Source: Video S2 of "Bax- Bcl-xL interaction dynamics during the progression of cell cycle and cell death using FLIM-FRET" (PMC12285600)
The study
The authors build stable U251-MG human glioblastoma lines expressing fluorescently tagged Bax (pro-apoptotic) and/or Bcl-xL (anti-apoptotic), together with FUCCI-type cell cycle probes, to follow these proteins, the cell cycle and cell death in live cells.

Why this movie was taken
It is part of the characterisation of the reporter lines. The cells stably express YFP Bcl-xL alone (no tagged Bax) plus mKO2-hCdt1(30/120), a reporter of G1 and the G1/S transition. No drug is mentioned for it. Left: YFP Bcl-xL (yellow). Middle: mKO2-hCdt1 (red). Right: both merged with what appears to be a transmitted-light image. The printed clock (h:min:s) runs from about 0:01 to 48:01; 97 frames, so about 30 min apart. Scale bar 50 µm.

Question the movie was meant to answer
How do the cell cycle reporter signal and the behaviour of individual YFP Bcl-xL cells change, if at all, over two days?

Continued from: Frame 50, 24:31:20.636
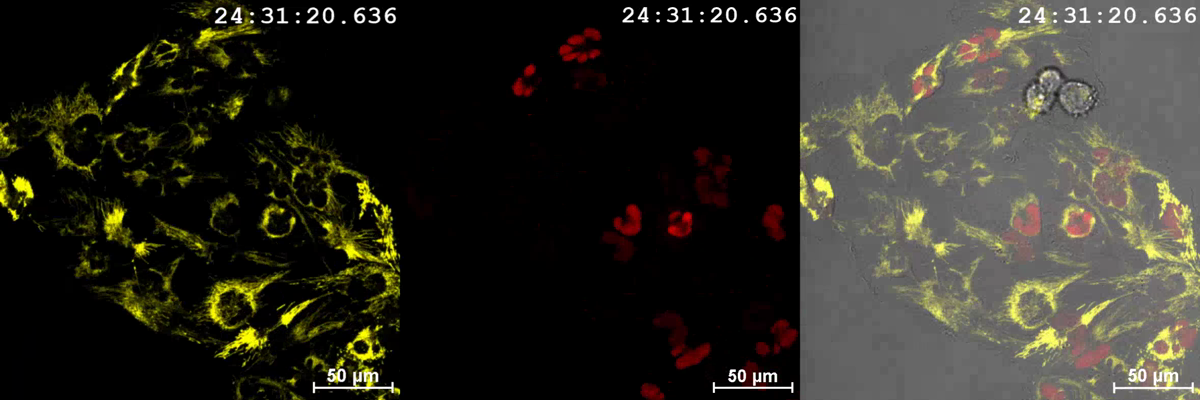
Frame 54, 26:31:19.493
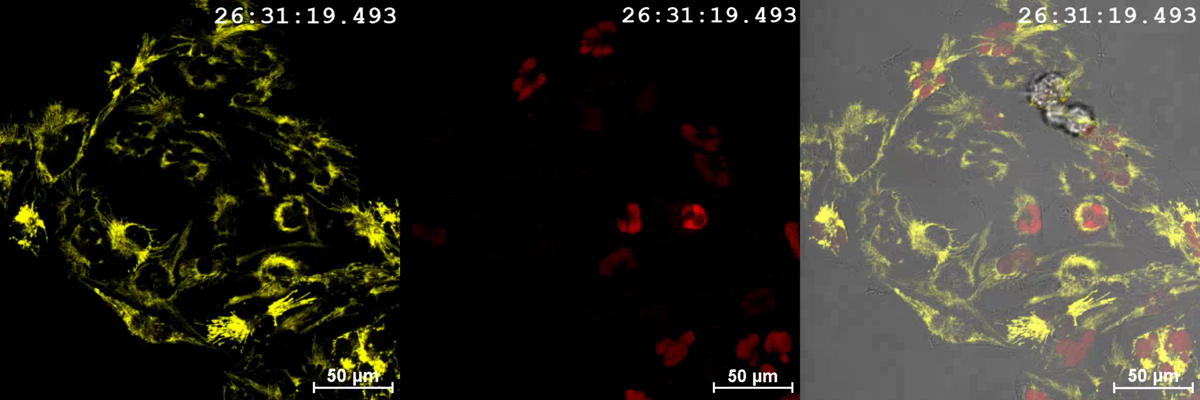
A rounded mKO2-negative cell near the upper cluster has probably reached cytokinesis, while late G1 entry in a left-edge daughter is now better supported. The sphere stays smooth until 25 h and becomes two-lobed by 25.5 h. Its outlines are then irregular and partly YFP-positive beside a granular cluster, so daughter survival is unproven until attached cells appear. Nearby, two nuclei gain faint mKO2-hCdt1 from about 25 h, some 2.5 h after the upper pair formed at 22.5 h, which suggests that daughters of that division did survive.

The left-edge daughter's signal climbs slowly but visibly by 26.5 h, strengthening delayed accumulation over silencing. Nuclei below the centre and at the lower right also hold or gain probe, consistent with continuing G1.

The large lower cell remains attached and mKO2-negative. Its mitochondrial ring stretches, then condenses into a perinuclear cap trailing a tail as the cell moves toward the right flank; migration or early contraction before mitosis could both do this. Nearby, strongly YFP-positive mitochondria splay from a tight bundle into separate fingers, probably through spreading and microtubule-based transport. YFP Bcl-xL stays on threads throughout. The smaller ringed cell keeps both its ring and bright mKO2, consistent with G1.

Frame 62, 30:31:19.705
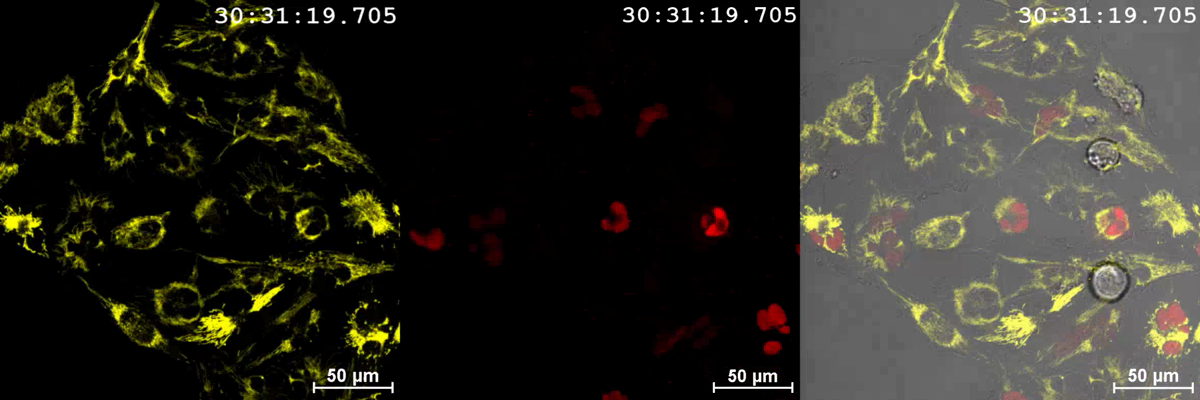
Several cells are probably crossing G1/S while recent daughters enter G1. The two upper-left nuclei lose mKO2-hCdt1 by about 29.5 h, and the pair near the old upper-right division fades as well. Two compact nuclei near the centre and right flank stay bright, so SCF-Skp2 clearance fits better than general dimming. The probe keeps rising in the left-edge daughter. It also builds from about 28 h in two adjacent nuclei beside it, probably the daughters of the lower-left division, roughly 5 h after mitosis.

The large lower mKO2-negative cell starts rounding at 27 h and is a smooth, refractile sphere by 27.5 h. It remains undivided 3 h later, longer than most earlier divisions, so mitotic delay or arrest is possible.

The upper granular cluster, the product of the 25.5 h division, separates into two bodies. One elongates against the substrate from 29.5 h with YFP-positive threads and a trace of mKO2, so it looks like a daughter trying to spread. The other stays round and refractile, and its fate is open. Attached cells keep YFP Bcl-xL on threads, even as the bright bundle contracts and re-extends.

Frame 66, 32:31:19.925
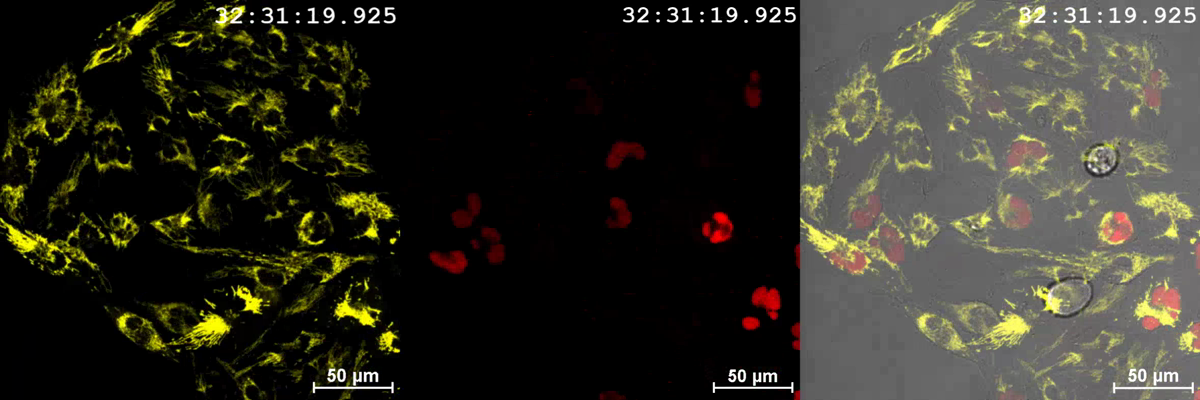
Another mKO2-negative cell has very probably completed mitosis, and quickly. Left of centre, a cell with a spread YFP Bcl-xL network contracts to a sphere by 31 h, becomes two-lobed by 31.5 h, and flattens at 32 h. By 32.5 h two separated, attached cells carry thread-like mitochondria, so both daughters appear to have inherited intact networks.

The large lower sphere contrasts sharply: about 5 h after rounding it is still undivided. It becomes oval and drifts onto a neighbour but keeps its diameter of about 29 µm, so it has neither swollen nor shrunk. Prolonged mitotic arrest and death both remain possible.

mKO2-hCdt1 strengthens in the three left nuclei as they advance through G1, but fades in one upper nucleus and in the elongated lower ones, probably at G1/S. The upper body that had been elongating flattens at 31 h into a YFP-positive cell with a compact, growing mKO2 signal at the same place. A late-respreading daughter in early G1 explains this better than drifting debris.

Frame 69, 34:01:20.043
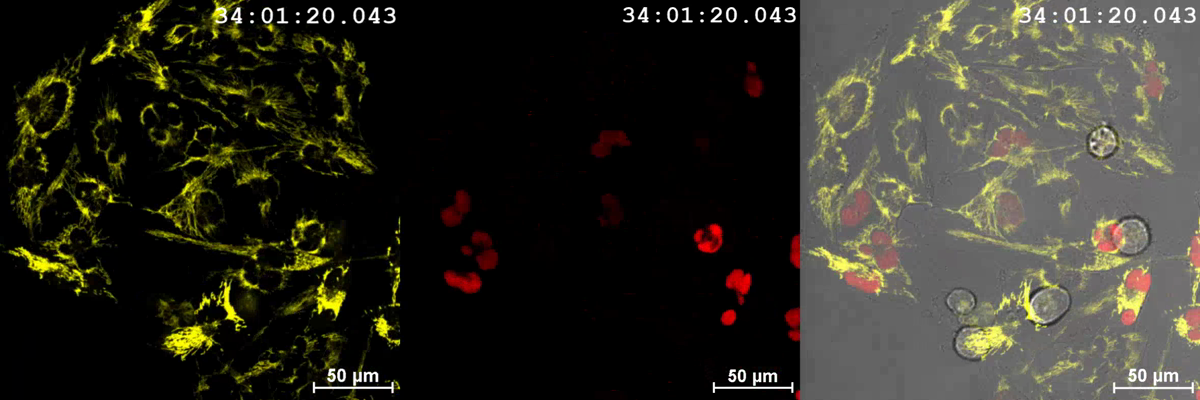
Three mKO2-negative cells round up within an hour, consistent with another burst of mitosis. The two adjoining lower-left cells still have open YFP Bcl-xL outlines at 32.5 h. One is a sphere by 33 h and the other by 33.5 h, so the two sites there represent two rounded cells, not one daughter pair. The one that rounded first is two-lobed at 33.5 h, and at 34 h a smaller sphere lies beside a flattening YFP-positive patch. This favours rapid division over blebbing death. On the right flank, a cell with branched mitochondria draws in against its brightly mKO2-positive neighbour, becoming a smooth sphere by 33.5 h.

The large lower sphere is still undivided about 6.5 h after rounding, consistent with prolonged arrest, failed mitosis or death. The upper refractile body has not respread either, though a faint mKO2 signal lies within its outline from 33.5 h.

mKO2-hCdt1 fades markedly in the central nucleus while right-flank nuclei stay bright, probably through SCF-Skp2 clearance at G1/S. That cell's mitochondria spread into a wide fan, so nuclear flattening could contribute.

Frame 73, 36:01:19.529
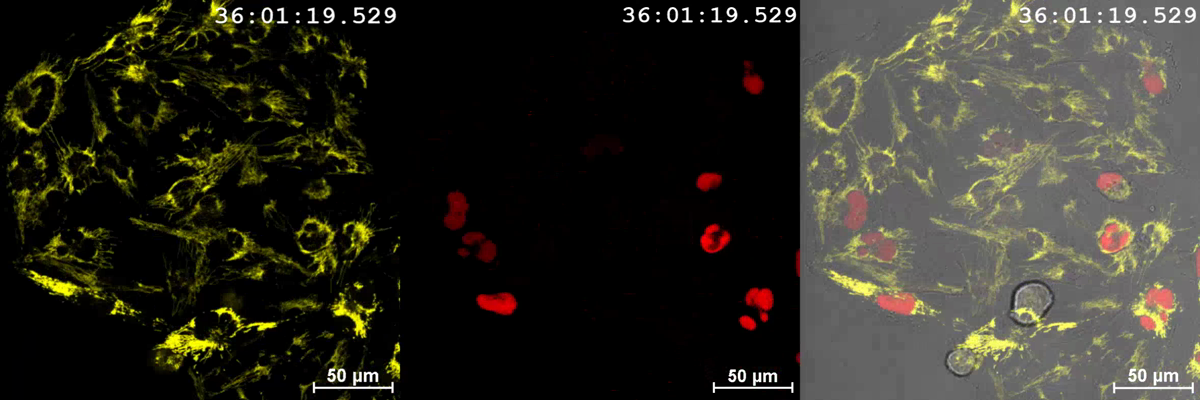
A right-flank cell has completed mitosis, and the upper refractile body proves to be a living G1 cell. The right-flank sphere stays smooth until 34.5 h and becomes smaller, divided bodies by 35 h. By 36 h at least one attached daughter has YFP Bcl-xL threads radiating beside the mKO2-positive neighbour, whose network also appears to gain threads, possibly from the second daughter.

The upper body drifts toward the flank until 35.5 h with a faint mKO2 signal inside it, then gives way at 36 h to a compact YFP-positive cell with a bright mKO2-hCdt1 nucleus. Probe synthesis cannot be that fast, so a rounded G1 cell probably re-attached and came into focus. If it is a daughter of the upper division near 25.5 h, it stayed rounded for about 10 h and survived.

At the lower left, the first cell leaves two patches of spread threads by 34.5 h, favouring division. Its neighbour turns granular at 34.5 h and is a smaller sphere afterwards, which could be division or blebbing. The large sphere is still undivided after 8.5 h.

mKO2 disappears from the central nucleus and fades in the one above, probably at G1/S, while the elongated left-edge nucleus brightens as its cell migrates and stretches.

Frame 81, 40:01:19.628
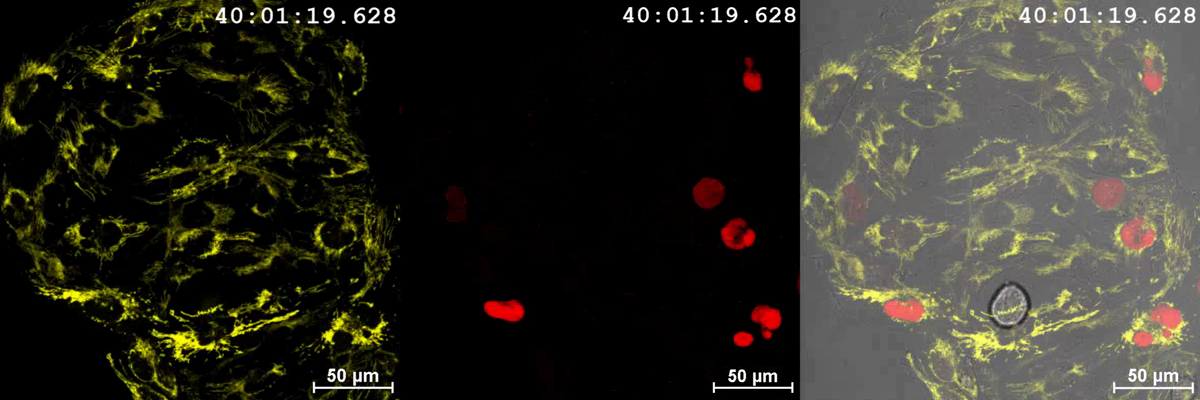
The cell that re-attached on the right flank is spreading. Its compact nucleus widens and its mKO2-hCdt1 drops by about a third at 37.5 h, while fine YFP Bcl-xL threads fan out beside it. The signal then holds steady to 40 h, so nuclear flattening explains the drop better than G1/S degradation, and the sustained recovery supports a living G1 cell. In contrast, one of the paired left nuclei loses its probe by about 39.5 h and its neighbour fades to a trace, while the elongated left-edge nucleus stays bright. That pair is probably crossing G1/S as SCF-Skp2 clears the probe.

The new right-flank daughter's mitochondria extend into long threads along the margin. At the lower left, the second sphere flattens at 36.5 h, and by 39 h elongated YFP-positive cells lie beside its site, favouring division; a granular cluster seen below at 37.5 h leaves some doubt. At the lower right another cell is round by 38.5 h, gives two outlines at 39.5 h and is flattening at 40 h, so mitosis continues here too.

The large sphere, still undivided 12.5 h after rounding, keeps its diameter of about 29 µm. It shows neither the shrinkage nor the blebbing of typical apoptosis, so long arrest and other forms of death remain open.

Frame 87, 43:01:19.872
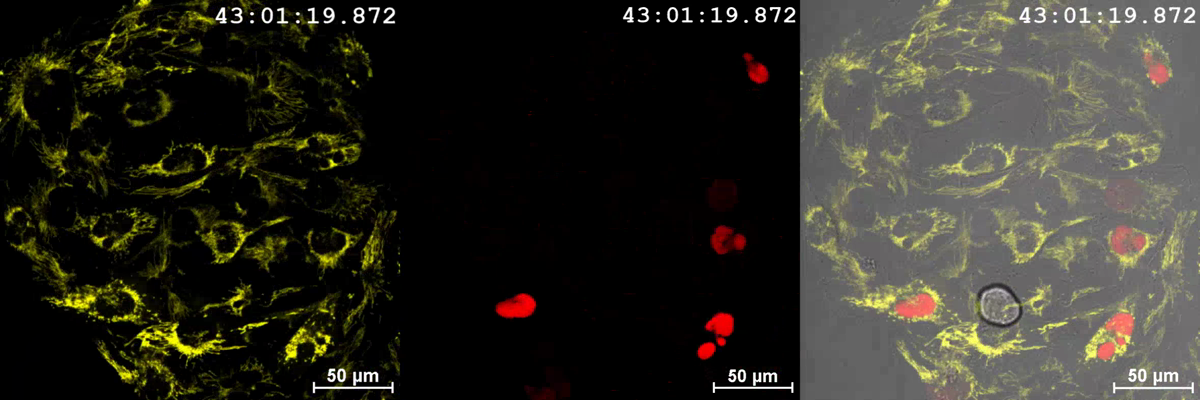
One right-flank cell is probably entering S phase, while other cells remain in G1. The round nucleus of the re-attached cell loses mKO2-hCdt1 steadily over three hours, to about a quarter of its level, without clearly widening, as its lobed neighbour changes little; SCF-Skp2 clearance therefore fits better than flattening or focus. The last trace in the left pair is also lost by about 41 h, whereas the left-edge nucleus stays bright. That cell's YFP Bcl-xL looks more beaded than threadlike around its nucleus, perhaps from mitochondrial fragmentation, though it remains well attached.

The lower-right cell contracts inward, and its YFP Bcl-xL still encloses a lobed nucleus plus separate mKO2-positive bodies that travel together. This suggests a multinucleated or micronucleated G1 cell, perhaps after faulty mitosis, rather than apoptotic fragmentation, since it stays attached with brightly labelled mitochondria. Its brightening could reflect probe accumulation or compaction.

A faint nucleus emerges at the lower margin by 43 h, perhaps in early G1. No new rounding is evident, so mitosis has paused since about 40 h; the large sphere remains undivided after 15.5 h.

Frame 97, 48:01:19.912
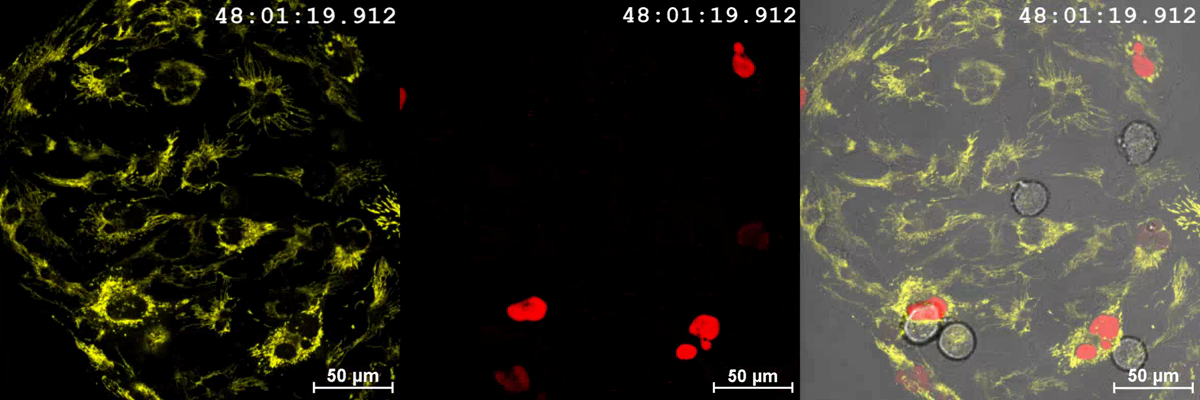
The mitotic pause ends as several mKO2-negative cells round up, showing that the line still cycles after two days with extra Bcl-xL. An upper-left cell is a sphere by 45.5 h and gives two unequal bodies at 47 h; attached cells with YFP Bcl-xL threads occupy the site by 48 h, so it probably divided. Cells at the upper right, centre and lower right round by about 47 h. The lower cell packs its mitochondria into a dense crescent, then lifts from focus as a sphere by 48 h. These four have not divided, so their outcome is unknown.

mKO2-hCdt1 is lost from the round right-flank nucleus by about 44 h, and its lobed neighbour falls to roughly a quarter of its 43 h level by 48 h, probably crossing G1/S after a long G1. The lower-margin nucleus slowly brightens, supporting early G1. The multinucleated cell, the left-edge cell and the compact upper-right cell stay attached and strongly mKO2-positive, further arguing against apoptosis in the first.

The old large sphere, still undivided after 20 h and unchanged in size, drifts onto another cell, so it is only loosely attached. Most attached cells keep thread-like mitochondria, though the left-edge and multinucleated cells look more beaded; there is no visible widespread collapse.

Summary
These glioblastoma cells cycle out of step while carrying extra Bcl-xL, which is known to restrain Bax at the outer mitochondrial membrane. YFP Bcl-xL marks threadlike, probably mitochondrial networks that ring nuclei, fan out and bunch as cells crawl. mKO2-hCdt1 accumulates in G1 nuclei and is lost around S-phase entry, when SCF-Skp2 is known to target it (PMC10958192).

Early G1 nuclei brightened by 2 h, and the top cell lost probe by 3 h. A lower-right mKO2-negative cell rounded by 1.5 h and probably divided. Clear divisions followed at about 7 h in the lower island, 8 h at the lower right, 9 h at the top and 11 h at two more sites. Most daughters regained detectable probe within about 1 to 3 h. Further rounding came around 13–18, 21–25, 31–35 and 38–39 h, then paused until about 45 h and resumed by 48 h. Most rounded cells gave way to attached cells, and several granular refractile bodies that looked dead later respread as mKO2-positive cells, one after about 10 h. One large sphere, formed at 27.5 h, never visibly divided. Attached cells mostly kept threadlike networks, without visible widespread collapse.

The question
The movie answers this partly. The reporter changes cell by cell: mKO2-hCdt1 rises over hours, persists for very different periods and fades out of step (0, 9.5, 20.5, 32.5 and 48 h). Cells that round for mitosis generally lack it. YFP Bcl-xL stays on threads in both mKO2-positive and mKO2-negative attached cells, changing mainly with cell shape; it looks diffuse or dim in rounded cells, probably largely through focus. I see no consistent cell-cycle relocation, though by eye two strongly YFP-positive cells with persistent mKO2 look more beaded late on.

Changes in Bcl-xL amount cannot be judged without quantification. With no S/G2/M marker, dark nuclei are ambiguous, and without a matched parental line, effects of extra Bcl-xL cannot be assigned.

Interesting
1. *Lobed and multiple nuclei.* Several G1 nuclei are lobed (9.5, 20.5 h). At the lower right, separate mKO2-positive bodies share one strongly YFP-positive cell from about 22 h, soon after rounded cells flattened there, and such a cell is still attached at 48 h. Cells may survive faulty mitosis. Extra Bcl-xL is not needed for this: a companion movie of the same study without YFP Bcl-xL shows lobed and fragmented mKO2 nuclei too. Tracking histone-labelled chromosomes in this and parental cells would test whether Bcl-xL affects how long such cells survive.

2. *Uneven G1.* Most daughters show probe 1 to 3 h after division, but the left-edge and lower-left daughters take about 5 to 6 h. Many nuclei then lose it in roughly 10 to 17 h, whereas a small ringed right-flank cell stays positive from about 14.5 to 48 h, fading only at the end, and the left-edge cell from 24 h to the end. This could reflect slow or arrested G1. The relative Bcl-2 delays cycle entry in T cells (PMC2270898), but the companion movie without YFP Bcl-xL also has long-lived bright nuclei, so Bcl-xL may not be the cause. Lineage tracking with a geminin reporter, EdU and a YFP-only control would help.

3. *A rounded cell that never divides.* The large sphere stays undivided for 20 h at a constant diameter of about 29 µm, close to the largest dividing cells. It may be arrested in mitosis or dead; nothing in the movie tells these apart. CDK1 phosphorylation in mitosis is reported to weaken Bcl-xL, yet overexpressed Bcl-xL reduces apoptosis during mitotic arrest (PMC10764939), and the importance of its phosphorylation is disputed (PMC9520339). Chromatin, caspase and membrane-integrity reporters would separate arrest from death, and a phosphorylation-resistant Bcl-xL would test the mechanism.

